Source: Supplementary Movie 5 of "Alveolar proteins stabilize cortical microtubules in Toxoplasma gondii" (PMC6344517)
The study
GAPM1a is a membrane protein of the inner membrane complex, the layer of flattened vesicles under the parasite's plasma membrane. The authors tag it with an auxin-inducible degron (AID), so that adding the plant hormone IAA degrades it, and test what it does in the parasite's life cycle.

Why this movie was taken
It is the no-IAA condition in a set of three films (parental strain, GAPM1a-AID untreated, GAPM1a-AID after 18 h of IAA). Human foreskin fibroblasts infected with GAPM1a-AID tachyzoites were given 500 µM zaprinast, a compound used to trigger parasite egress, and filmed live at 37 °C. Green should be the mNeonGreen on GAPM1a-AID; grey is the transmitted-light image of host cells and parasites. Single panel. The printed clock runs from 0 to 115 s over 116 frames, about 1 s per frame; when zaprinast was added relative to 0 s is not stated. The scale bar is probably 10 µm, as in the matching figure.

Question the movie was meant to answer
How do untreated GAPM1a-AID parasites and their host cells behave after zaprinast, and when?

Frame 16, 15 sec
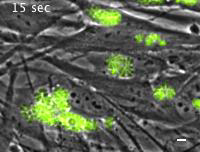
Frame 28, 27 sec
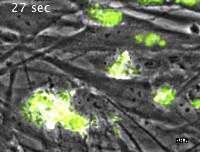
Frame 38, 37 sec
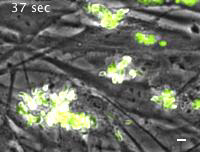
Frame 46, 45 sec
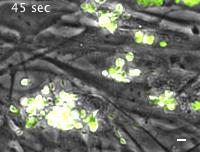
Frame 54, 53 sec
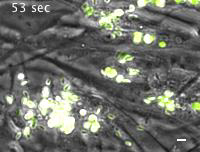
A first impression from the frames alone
Refractility and dispersal separate in both directions within one film. Seen: the first cluster loosens from 7 s and its parasites scatter mainly as dim, thin-outlined ovals, with only an occasional bright spot (about 29 s). The two larger lobes of the three-part group become very bright at 38-45 s but stay rounded and crowded to the end. That resembles the brightening without dispersal described for the IAA-treated companion, although GAPM1a-mNeonGreen is present here. Inference: the optical change, probably permeabilisation-linked, and motility may be parallel outputs with separate thresholds. Parasite thickness, overlap or focus could also explain the contrast.

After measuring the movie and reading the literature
Bright and scattered parasites do not clearly separate
One small group of parasites scatters looking dim while another stays bunched and bright, but the dim ones look like other lone parasites at first, the bunched ones do move, and this film cannot show that brightening and movement come apart.

What cannot be tested comes first: the film has no permeability marker, calcium reporter or depth, and bright parasites are clipped white. Refractility is only a possible stand-in for membrane breach.

The reader proposed that brightening and movement separate in both directions: a small cluster scatters while dim, and two lobes of another group brighten without scattering. The appearance is partly real. The cluster loosens at 7-8 s and becomes thin ovals. Of four I could follow, two stay dim to the end, one brightens slowly and one is bright from about 49 s and moves away. The lobes reach half-maximal brightness at 43-48 s and end compact.

The inference is not supported. At 30-60 s the cluster's ovals are as bright as lone parasites elsewhere at three thresholds (4-7 tracks against 22-24 and 5-15). The lobes shift from 26-29 s, a parasite protrudes, and others arrive. Pattern change and brightening begin within 4 s of each other in five of five vacuoles.

Several results go against me. Late tracks in the cluster area are dimmer at two of three thresholds, and my earlier late comparison was contaminated by bright newcomers from the large complex. Spread, as opposed to first rearrangement, lags brightness by 6 s or more in four of five vacuoles. Lag correlation puts the lobes near the parental mass until 95 s (0.75-0.76 against 0.77-0.79), but they quieten to 0.86 afterwards, and the untreated right vacuole scores almost as still as one IAA vacuole. That measure is therefore weak. A green-pattern lead of movement over brightness had no valid control and is left open.

The likeliest account, about 75%, is ordinary egress with staggered starts seen through overlap, focus and clipping, perhaps with confinement in a narrow host cell. Some dim ovals may have entered neighbouring cells; the paper says these parasites invaded adjacent cells, but entry is not resolved here. All causes are inference from one cluster and one group.

Fig. 3d shows this field without discussing either group, and the paper itself reports lysis without motility after IAA. The nearest other paper, PMC5473411, counts lysed vacuoles with 'no movement' in mic2 knockouts; immobilised wild-type parasites also permeabilise. What is left is an unreplicated contrast, absent from both companion films, and not worth pursuing without a soluble vacuole marker and z-stacks.

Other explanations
1. Permeabilisation and motility with separate thresholds, seen here (about 8%). For: 2 of 4 dim ovals; compact lobes; separability known in mutants or with drugs. Against: close onsets in 5 of 5 vacuoles, moving lobes. Refractility is not a permeability measure, so this film cannot test it.
2. Dim ovals have entered neighbouring cells, where they would look less refractile (about 12%, for the first-cluster half). For: two are nearly still from about 60 s; the paper says these parasites invaded adjacent cells. Against: no entry is resolved at this pixel size.
3. Lobes express less GAPM1a (about 2%). Against: starting green in the group is 104, v 89, 82, 98, 125 in the four others; display-scaled values, n = 1 group.
4. Focus or drift alone (about 3%). Drift is below 1 px, though the lobes look blurred.
Host confinement or an intact vacuole membrane could contribute to the best explanation; no marker tests it.

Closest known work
Nearest, opened: PMC5473411 (passages) scores induced egress of mic2 knockouts as intact vacuole, lysed with 'no movement', or movement out. Same: lysis without dispersal is a counted outcome. Differs: fixed assay, mutant.
- PMC6344517 (source, opened): IAA parasites lyse host cells without moving; needs GAPM1a loss.
- PMC4223073 (opened passages): cytochalasin-immobilised wild type still permeabilises host cells, PLP1-dependent.
- PMC6294395 (opened passages): PLP1 mutants secrete but fail to permeabilise when immobilised; trapped in spheres.
- PMC9113570 (opened passages): in plp1 knockouts motility starts well before egress; the converse direction.
- PMC6372287, PMC5375643 (opened passages): actin background.
Left as new: only an unreplicated, unexplained contrast between one cluster and one group in one untreated film.

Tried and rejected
- Whole-box green correlation put pattern change 3-8 s before brightness in several vacuoles. Not used for order. The matched luminance measure run afterwards 'changes' at 8-11 s in every box, including empty background and IAA vacuoles, so that one is uninformative. No green control exists in the IAA film, so a true small lead of movement is not excluded.
- Late isolate brightness per detection: contaminated by newcomers, withdrawn as support.
- Bright area as dispersal in the three-part group: contaminated by arrivals.
- Lag-10 correlation as a motility score: does not separate the untreated right vacuole from the second IAA vacuole, so used only as weak evidence.
- Fig. 3d timing match is by eye only.

